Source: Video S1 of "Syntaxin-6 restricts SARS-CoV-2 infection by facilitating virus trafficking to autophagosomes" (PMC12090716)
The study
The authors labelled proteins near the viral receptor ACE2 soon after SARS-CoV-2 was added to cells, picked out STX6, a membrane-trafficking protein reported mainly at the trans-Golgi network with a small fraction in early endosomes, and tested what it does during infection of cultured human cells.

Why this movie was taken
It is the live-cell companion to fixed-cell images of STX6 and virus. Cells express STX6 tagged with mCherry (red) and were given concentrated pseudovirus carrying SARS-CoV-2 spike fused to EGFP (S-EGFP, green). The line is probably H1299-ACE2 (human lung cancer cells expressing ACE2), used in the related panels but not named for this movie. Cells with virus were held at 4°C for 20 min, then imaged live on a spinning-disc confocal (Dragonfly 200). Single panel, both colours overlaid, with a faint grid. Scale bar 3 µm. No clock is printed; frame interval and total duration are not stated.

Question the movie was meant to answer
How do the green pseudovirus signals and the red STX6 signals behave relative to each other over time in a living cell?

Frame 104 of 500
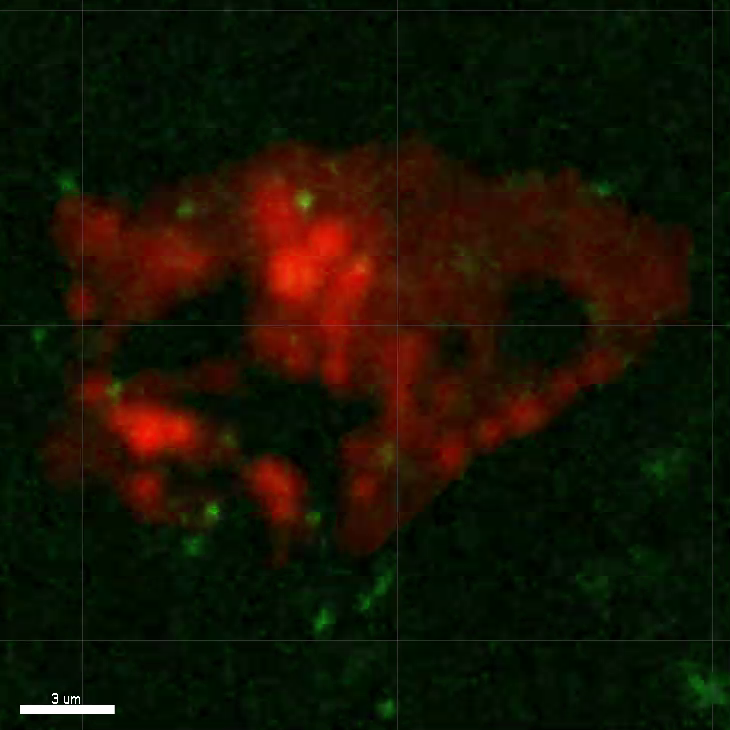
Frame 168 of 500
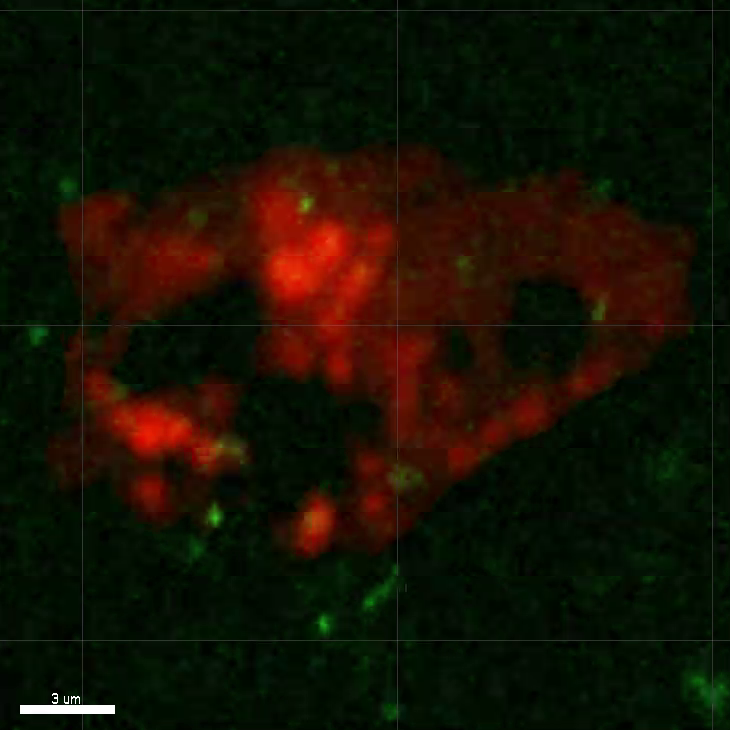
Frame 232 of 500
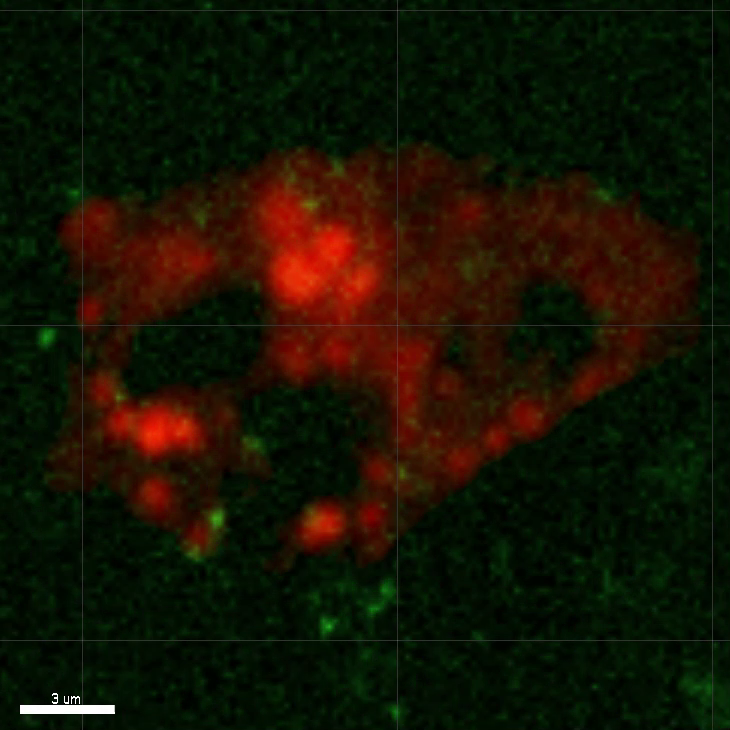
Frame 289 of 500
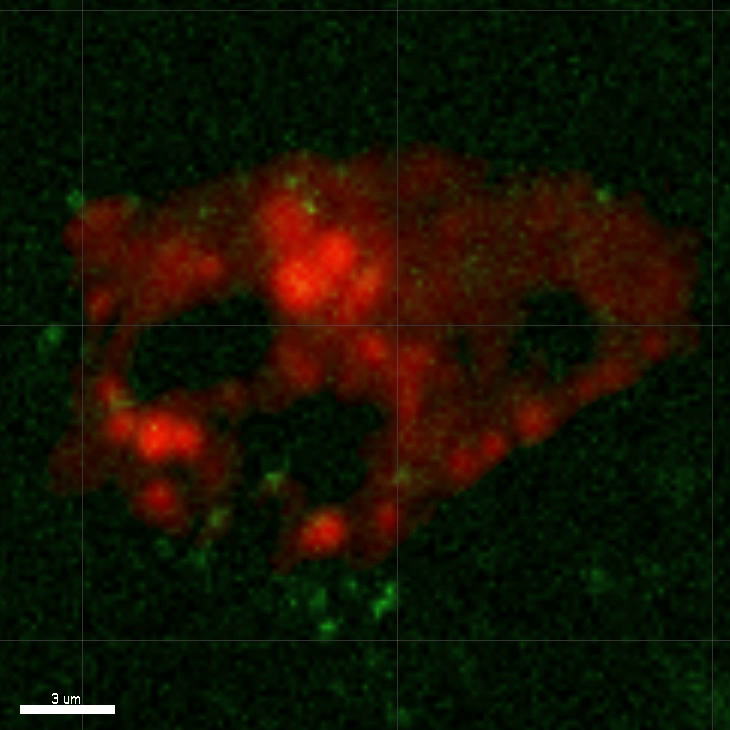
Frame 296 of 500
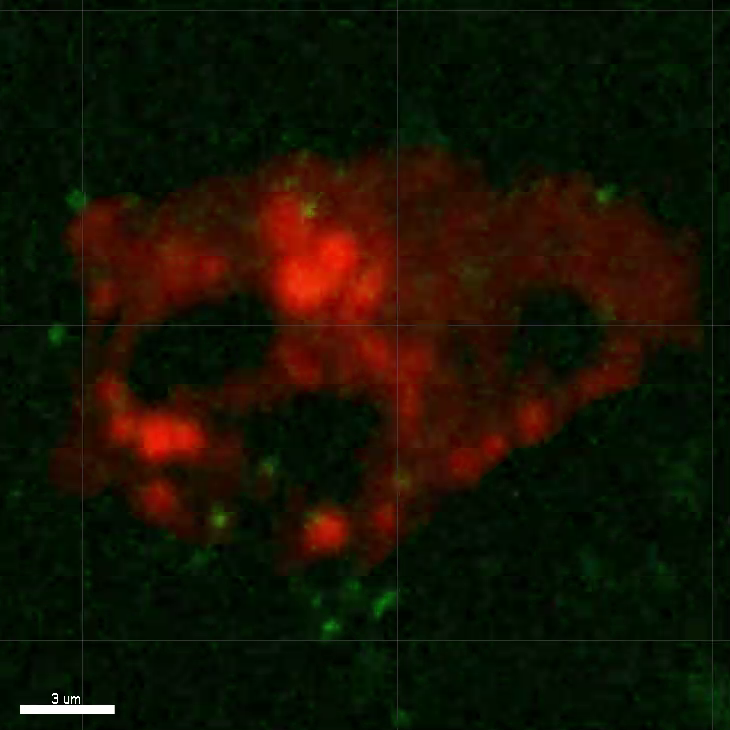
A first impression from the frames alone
STX6 arm meets two virus spots, pinches off and leaves; the S-EGFP stays as one brighter spot. Seen: around 157-172 the cluster extends an arm overlapped by two faint S-EGFP spots. By 186 the arm is a separate rounded STX6 body moving away, and S-EGFP is one compact, brighter spot beside it with little STX6 over it. Inference: STX6 membrane may have contacted, gathered or released virus, or spots on a flexing surface may have come together as a tubule passed beneath. The order (overlap, fission, brighter S-EGFP left behind) differs from simple cargo transport. De-acidification or return to the surface could also brighten EGFP, but nothing here shows either.

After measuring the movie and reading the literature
STX6 blob buds off; two virus spots converge
In one event in one cell, a piece of STX6-labelled membrane buds off a larger cluster while two nearby faint virus spots become one main spot, and their combined light does not rise, so no true brightening of the virus is shown.

This is one event in one cell, in the paper's only movie, and depth cannot be tested. The 500 frames are about 39 acquired images, each repeated about 13 times, with no stated interval.

The red part is real. At the inner end of the lower-left cluster an STX6-labelled lobe rounds up, separates gradually and moves about 2.7 µm before fading. It is one of two lobes followed leaving this cluster end. The earlier one, at the start of the movie, budded with no detectable S-EGFP on it and joined a larger STX6 body to the right. Budding here therefore need not involve virus, although a dim or out-of-plane particle could have been missed.

The virus part needs restating. Two faint spots existed beforehand. One had been visible since frame 103 on its own dim STX6 lobe. The other overlapped the arm's shoulder in two images, half a micrometre from the body centre. When the body separated, the spots formed one main peak. That peak was brighter than either spot, but total light was not higher: 28-30 thousand units before and 21-26 thousand after with fixed-width fits; 31-33 thousand and then 24-32 thousand with free width. Artificial unchanged pairs 8-12 pixels apart give the observed peak, while 1.5-fold brighter pairs overshoot it.

Several measurements limit this. One single spot of 22-25 thousand units gives the same peak. The first spot had already varied 2.5-fold before contact, and the stationary spot varies by 16%. Two components still fit better than one afterwards, so true merging is not established. Loss of one spot with brightening of the other thus remains a serious rival.

Virus was not visibly stripped of STX6: the red level at the persistent spot was unchanged, and the second spot and the departing body moved in different directions. Nothing shows de-acidification, surface return, gathering or release.

Fig 4H shows this cell and boxes the earlier lobe on its way to another virus spot, which the paper calls coalescence or fusion. The later separation is not described in the passages read. Pinching of tubules away from retained cargo is known, as is merging of virus-bearing endosomes.

My verdict: ordinary budding beside two converging spots (65%); one spot lost and the other brighter (25%); membrane contact that gathered or released virus (8%); EGFP dequenching (2%). Z-stacks with timing and a second virus label would decide.

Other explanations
1. One spot left focus or view and the other got brighter (about 25%, raised from 15%). For: a single 22-25k spot reproduces the peak (110-122); spot 1 alone was 18.9k at t11 and had changed 2.5-fold earlier; total falls slightly. Against: spot 1 was 14.4k and spot 2 15.6k just before, so one must rise about 1.4-fold as the other vanishes; two components are preferred at t14-t18.

2. STX6 membrane contacted, gathered or handed over virus, then split off (about 8%). For: overlap in 2 images, then separation. Against: 0.5 µm offset, no shared motion, spot 1 never on the arm, no STX6 change at spot 1. Not excluded without z data.

3. EGFP brightened by de-acidification or return to the surface (about 2%). Against: no rise in total, 1.5-fold pair brightening excluded. A rise under about 20% could be missed, and a change in one spot hidden by loss of the other is not testable.

Artefacts: repeated frames overstate sampling, and frame 168 is compressed. Red bleed-through was modelled; it is a few grey levels at body intensity and does not make the spots, whose fits at t9-t18 are 8.5-26k.

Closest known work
Nearest opened: PMC3091875 (passages read): transferrin tubules pinch off early endosomes live and leave EGF cargo behind. Same order, membrane leaves and cargo stays; differs in cargo, label and 2 s timing.

PMC12090716 (source, passages read): same cell and budding site, STX6 meeting S-EGFP; reports joining, not the later separation.

PMC2592694 (passages read): dengue-bearing endosomes merge; cites Semliki Forest virus gathered into a Rab7 domain that pinches off. There the virus leaves with the bud; no STX6.

PMC8041880 (passages read): mathematical model of endosome fusion and fission with virus; no STX6 imaging.

Abstract or opening only: PMC11359012 (SARS-CoV-2-like particle kinetics and pH), PMC6453939 (targeting of Stx6 vesicles).

Left as new: only this single instance with STX6 and S-EGFP. No separate report was found in 7 searches.

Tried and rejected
Counting movie frames as time points. Frame 168. True 1.5-fold S-EGFP brightening of the pair. Drift or focus change. Bleed-through as the source of spots. Shared motion of spot 2 and the bud. Failed as a discriminator: peak brightness does not separate a merged pair from one 22-25k spot. Unsure: linking spot 2 before t11, where it jumps 33 px. Seven literature searches gave no closer match.

